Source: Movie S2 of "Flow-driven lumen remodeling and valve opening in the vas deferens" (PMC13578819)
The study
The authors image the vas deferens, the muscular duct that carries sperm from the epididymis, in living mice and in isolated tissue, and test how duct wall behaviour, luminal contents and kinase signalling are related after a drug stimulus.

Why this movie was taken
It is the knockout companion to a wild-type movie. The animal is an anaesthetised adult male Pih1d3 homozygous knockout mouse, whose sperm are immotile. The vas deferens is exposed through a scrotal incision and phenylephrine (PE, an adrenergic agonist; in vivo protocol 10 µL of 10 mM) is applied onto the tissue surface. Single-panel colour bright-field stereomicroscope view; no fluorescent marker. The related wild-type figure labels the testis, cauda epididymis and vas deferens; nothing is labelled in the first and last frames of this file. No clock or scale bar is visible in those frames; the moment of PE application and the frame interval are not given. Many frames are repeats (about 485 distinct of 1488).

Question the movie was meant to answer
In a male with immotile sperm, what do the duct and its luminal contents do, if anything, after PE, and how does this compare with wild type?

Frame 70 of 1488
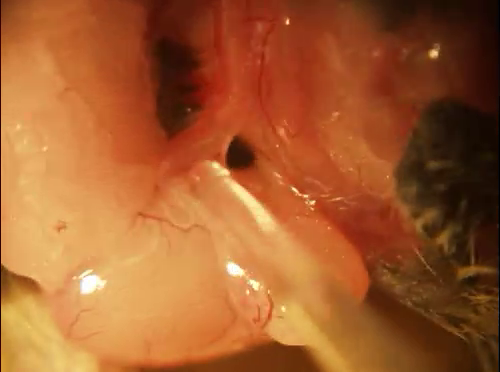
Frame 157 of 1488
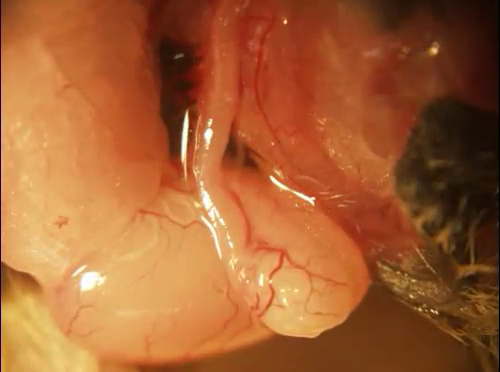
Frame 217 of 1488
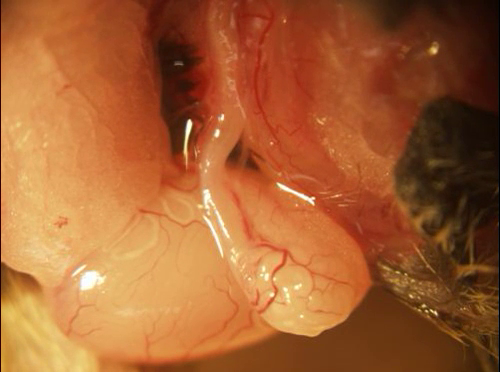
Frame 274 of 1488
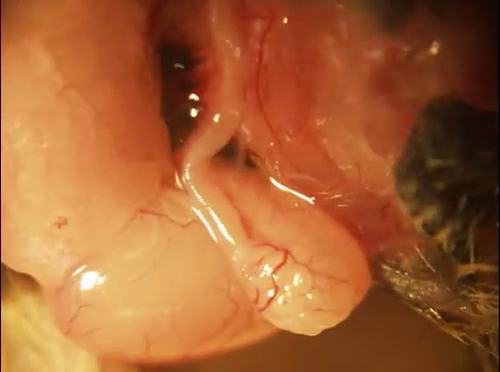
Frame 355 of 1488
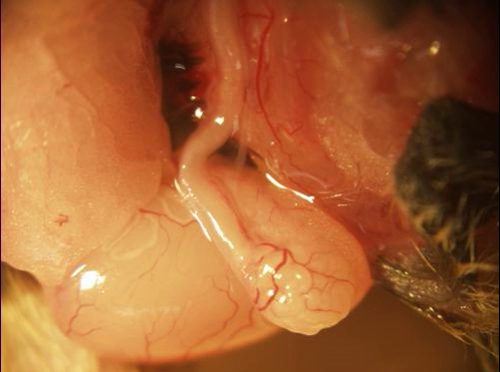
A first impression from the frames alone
The knockout duct responds in two mechanically distinct phases: a fast reversible shortening, then a slow one that holds. Seen: after the pipette leaves, the folded vas becomes a nearly straight cord by about frame 157, folds again by 274-355, then straightens slowly from about 427 to 592 and holds to about 799. The cauda is drawn toward the cord both times. The second rise takes roughly twice as many frames as the first. Established: isolated mouse vas gives a fast then a maintained contraction to phenylephrine. Inference: the phases may be one muscle moving from calcium release to sensitised tone. They could also be two sites: the dosed bend first, then the cauda or the duct in the cord as drug spreads from the drop. The second reading is not usually considered and would change what the slow phase means. The response occurs with immotile sperm, so swimming is probably not needed for either phase.

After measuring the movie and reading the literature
Sperm duct contracts twice after drug
In one male mouse with immotile sperm, the sperm duct straightened quickly after an adrenaline-like drug, partly bent again, then straightened slowly and stayed so, much as it did in one normal male.

Missing tests first: no force, calcium, inhibitor-by-phase, vehicle time course or surface-mark data exist for these movies, so the cause of each phase is untested. Main Figure 1 could not be opened.

What is seen is a two-step response in the duct that carries sperm. In this one Pih1d3 knockout male, the folded duct straightens after the phenylephrine drop, partly folds again, then straightens slowly and stays. Hand-drawn centrelines give 348 px before, 274 at frame 199, 292 at 328 and 252 at 799. Click jitter shows both shortenings are well beyond error, but the 18 px rebound is only about 1.8 SD. Re-bending is certain; true re-lengthening is likely.

The first reader overstated two points. Only about a quarter of the first shortening returns, and the cauda epididymis does not fall back. The second phase takes about four to five times as many frames as the first, and holds to the end.

A fast then slow shortening occurs in 4 of 4 movies measured. In the clocked wild type it is straight by 4-7 s, bent again by 14 s and held by 34 s. Isolated knockout tissue shortens, lengthens and shortens slightly, though bending or lifting confounds the first minimum. Isolated wild-type tissue contracts early, changes by at most about 2% between phases, then shortens from 415 to 358 px between tracked patches. That small dip counts against simple muscle relaxation as the whole account of in vivo re-bending. Neither phase requires swimming sperm, as far as these two knockout movies show.

The two-site idea is weakened, not excluded: the pipette was at both bend and cauda junction before straightening, and tissue described as uniformly dosed has two phases. Sliding out of the cord cannot explain shortening of excised ducts. Buffer gives no shape change at 10 s.

The best explanation is the known fast then maintained response of vas muscle to phenylephrine, reported as force in isolated mouse vas and blocked by prazosin (PMC9546997). The source paper also calls the response biphasic and, ex vivo, a rapid contraction then progressive shortening. The calcium-release-to-sensitised-tone idea is inference, and a review gives calcium stores little role in rat vas.

What is left is re-bending between phases in 2 of 2 in vivo movies, not described in the text I read. Paling near the cauda accompanies it, but the bend also pales and fades earlier, and colour is confounded. This is a known response, well seen.

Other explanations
(a) Two sites, bend dosed first and cauda or cord later: about 0.12 as the main cause. Test needed: local dosing and per-segment strain; cannot be run. Against: the pipette was at both bend and cauda junction before phase 1; the cauda moved in phase 1; two phases occur in S1, S3 and S4, with uniform ex vivo application according to the text. For: penetration and spread up the cord are unmeasured, and the cauda's non-return in S2 fits segments behaving differently.

(b) Duct sliding in and out of the cord: about 0.05 alone, possibly a contributor to the S2 re-bending, where no material marks could be tracked. Against: excised ducts, with the cut end in view, also shorten.

(c) Drop, meniscus or pipette touch: about 0.03. Against: the fold persists under fluid at frames 85-103 (L=339); PBS gives no visible change at 10 s. A PBS still at one time cannot exclude later or transient effects.

(d) Luminal filling causes the re-bending: about 0.15 as a contributor. For: paleness near the cauda rises 0.757 to 0.823 over frames 175-370, and the bend pales 0.616 to 0.71 over frames 370-514 as it straightens. Against: the bend first pales from 0.466 to 0.688 during phase 1, then loses some, the lower limb shows no steady rise, and colour is confounded by tilt, highlights and hand centrelines; timing does not show cause.

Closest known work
Nearest opened: PMC9546997 (passages). Isolated mouse vas; PE gives a fast then maintained contraction, both blocked by prazosin. Same tissue and drug; it records force ex vivo, not duct shape in the living animal. Left as new: at most the in vivo re-bending between phases, in 2 of 2 movies including one knockout.
PMC13578819 (source, passages): same experiment; biphasic response named; re-bending not described in passages read.
PMC3749770 (opened, passages): review of biphasic, mostly nerve-evoked responses and Rho-kinase in noradrenaline contraction.
PMC11377391 and PMC4600378 (not opened, abstracts only): biphasic nerve-evoked contraction, ATP fast and noradrenaline slow; PE here was applied directly.

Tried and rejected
Brightest-pixel duct centre at y=150 failed where highlights crossed the duct (a check early values). The automatic duct edge at y=140 failed at frames 175, 199 and 530. S3 mask extents were unusable because the drop's rim and fluid enter the mask, and a mid-duct patch at x=540 never moved, which may be a stationary middle or a stuck tracker. Highlights are not material marks, so no segment strain. S2 time base: not given; the breath interval of about 8 stored frames matches the wild-type movie's frames, which hints at about 3 stored frames per second, so no claim that the knockout is slower. No splice found beyond breathing spikes.

